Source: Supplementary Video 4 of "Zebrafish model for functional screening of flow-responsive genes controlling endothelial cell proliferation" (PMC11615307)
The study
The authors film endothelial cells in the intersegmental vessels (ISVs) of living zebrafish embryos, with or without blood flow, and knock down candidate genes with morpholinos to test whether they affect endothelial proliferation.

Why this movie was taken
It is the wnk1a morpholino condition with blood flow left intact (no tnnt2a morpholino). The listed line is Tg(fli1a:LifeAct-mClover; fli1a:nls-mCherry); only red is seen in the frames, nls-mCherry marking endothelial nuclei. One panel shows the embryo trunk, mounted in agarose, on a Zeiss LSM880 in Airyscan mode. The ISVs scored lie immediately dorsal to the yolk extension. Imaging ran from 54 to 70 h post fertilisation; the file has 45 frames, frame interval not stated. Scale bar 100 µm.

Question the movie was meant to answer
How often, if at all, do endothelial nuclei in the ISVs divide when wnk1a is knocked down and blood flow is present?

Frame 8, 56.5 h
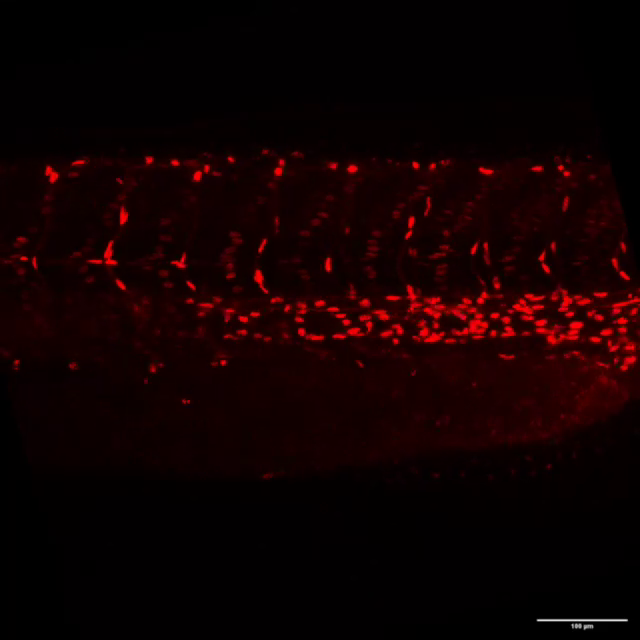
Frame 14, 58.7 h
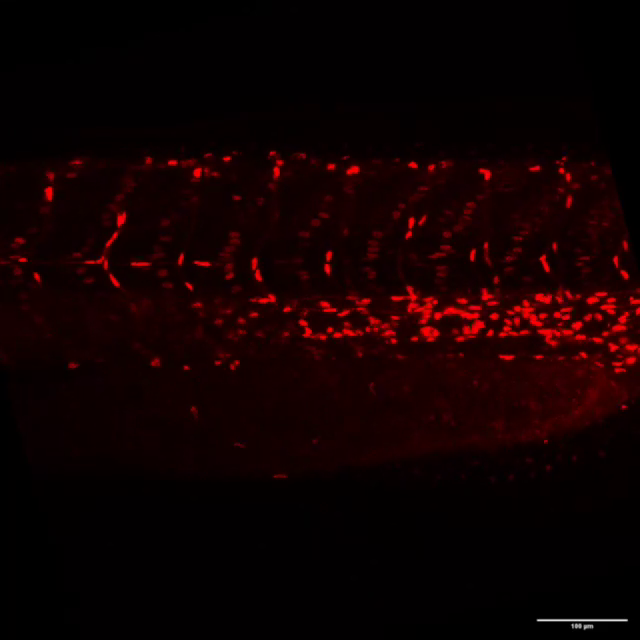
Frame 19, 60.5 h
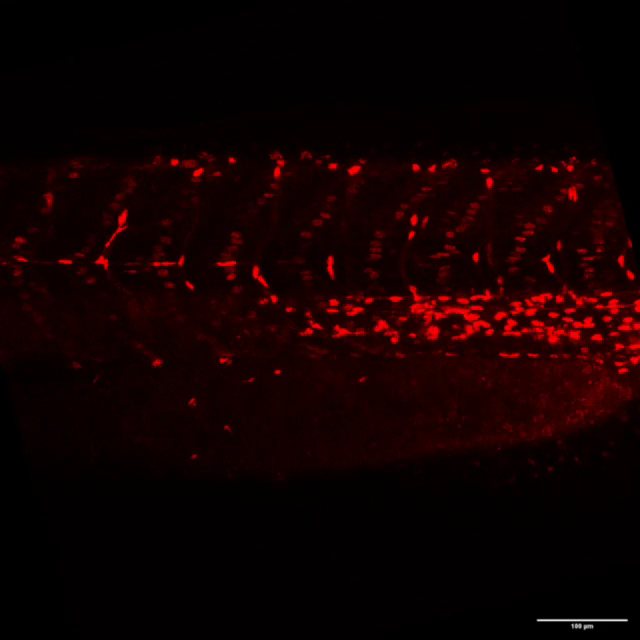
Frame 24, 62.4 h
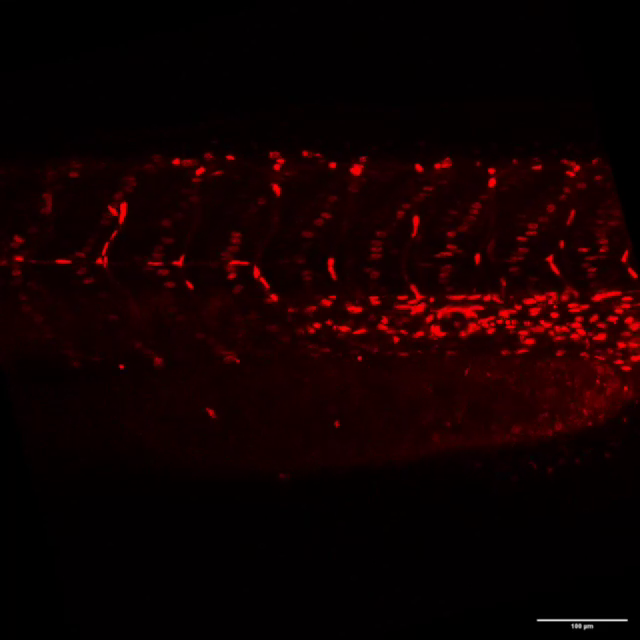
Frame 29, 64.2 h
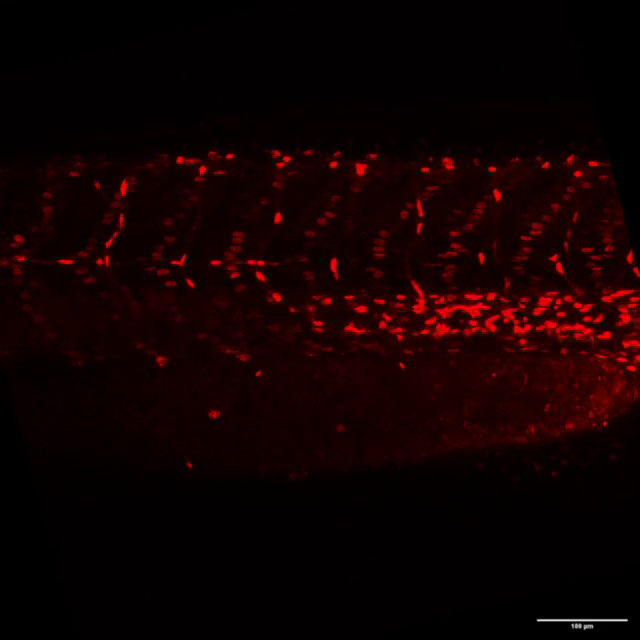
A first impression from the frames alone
One ISV appears to reverse its direction of nuclear traffic, from descent to ascent. Seen: around 55.8-58.0 h a nucleus leaves the dorsal junction of this vessel and descends to lie beside the resident pair. From about 64 h the upper nucleus climbs, and it joins the dorsal junction cluster by 68.5-70 h. Known (as cited in the notes): venous ISV cells migrate dorsally against flow, and arterial ISV cells were reported not to migrate. A vessel with fixed identity should not show descent and later ascent. Inference: flow direction or vessel identity may have been remodelled around 58-64 h, or the cells may ignore flow cues, possibly because of wnk1a loss. Rival: two vessels (left and right sides, or an ISV and a neighbouring cell) overlap in projection, so the descending and ascending nuclei belong to different tubes.

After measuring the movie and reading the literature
Two overlapping paths probably mimic a vessel reversal
One nucleus moves down and another later moves up at the same trunk position, but they run on paths 12-21 pixels apart and probably belong to two vessels that overlap in the flattened image, so no vessel is shown to reverse.

Each trunk segment of a zebrafish has an intersegmental vessel on the left and one on the right, which can overlap when depth is flattened. The first reader saw a nucleus go down and another later go up at one such site, and asked whether the vessel had reversed. The tests that would settle this need depth, the actin channel, blood-cell direction or an arterial marker; none is in the file.

Both movements are real, one each way, at one site in one embryo. After drift correction a nucleus descends about 40 pixels between about 55 and 59 h and ends beside a resident pair. From about 64 h the upper resident climbs about 50 pixels to the dorsal vessel. 

They do not run on the same path. The descending nucleus starts about 21 pixels from where the climbing one ends, and when both are visible they are 12-15 pixels apart. In the lower half of the site two faint channels can be separated in 4 of 6 usable time windows at one height and 4 of 7 at another. Of six nuclei counted, three move cleanly, and all three fit one direction per route. 

Several results do not help this reading. Along the upper path of the descending nucleus there is no clear second channel once it has gone. One nucleus is static. One moves up and then back by about 10 pixels. The ventral nucleus, which I first took as climbing, separates into two and may be dividing. The channel test also gives extra peaks at other sites. I have therefore lowered my confidence and raised two alternatives: a single upper vessel with two roots, and a descending cell outside the vessel. Neither needs a reversal.

The likely explanation, inferred at about 75%, is two overlapping vessels. Paired strands are visible nearby, at a site in MOESM5 and in Fig. 1A. The nearest paper, PMC8918813, reports that cells enter arterial vessels from the dorsal vessel and leave venous vessels into it; PMC6737902 finds only weak left-right coordination. PMC6294260 saw no migration in arterial vessels. Published traffic was earlier, 26-44 h, so at most the later timing is new.

The movie's treatment is uncertain because files are not in video order, and no matched control could be used. The source paper's text passages, Figs 1, 2, 3, 4 and 7 and supplement do not score nuclear migration.

Conclusion: the two movements are seen; reversal of one vessel, and any role for wnk1a, is not supported.

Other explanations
1. One upper ISV with two ventral roots (a Y, or three-way connection). For: the faint channels meet near y 240 and the upper second tube is not clear. Against: the descender runs 12-15 px beside the upper tube and starts elsewhere. About 10%; then the descender may lie outside the ISV.
2. The descender is a non-ISV fli1a-positive cell. For: off-tube, no clear channel on its upper path, dims, fate lost. Against: leaves the DLAV cluster; another nucleus descends on the lower right route. About 8%.
3. One ISV that reversed flow or identity, or whose cells ignore flow because of wnk1a loss. For: both motions reach one projected site; the lower resident reverses by about 10 px; MO-wasb shows wrong-way traffic. Against: path separation; no control; one event. About 6%.
4. Drift or repeated frames as the cause of motion: vertical drift about 1 px against 40-50 px; no frame repeats. About 1%.

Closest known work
PMC8918813 (opened), the nearest: same - cells enter arterial ISVs from the DLAV and leave venous ISVs into it; wasb knockdown gives wrong-way exchange. Differs - 26-44 hpf, vessel identity known, not wnk1a. Left as new: at most that such traffic is seen once each way at 54-70 hpf.
PMC6737902 (opened): same - slight ventral movement or none in arterial ISVs, dorsal in venous; weak contralateral patterning; three-way connections during remodelling. Differs - earlier remodelling, not wnk1a.
PMC6294260 (opened): same - upstream migration in venous ISVs. Differs - no migration in arterial ISVs, which does not favour my reading of the descender.
PMC4149531 (opened): wnk1 morphants have inhibited ISV and DLAV growth; no reversed traffic in the passages read.

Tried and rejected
Integrated signal around the pair: about 18,500 (frames 1-4), 28,000 (8-10), 21,000 (24-25); inconclusive through overlap and dimming. Automatic tracking: 6 up and 10 down in main, 11 up and 6 down in MOESM5, but it missed both focal nuclei and may swap links; not used as evidence. Dorsal double peak at rows 172-182: withdrawn, likely contaminated by bright nuclei. Channel along the descender's upper path: negative or marginal. Peak test at five other sites: not a clean control. Ventral nucleus moving up: withdrawn as evidence of migration, as it separates into two.

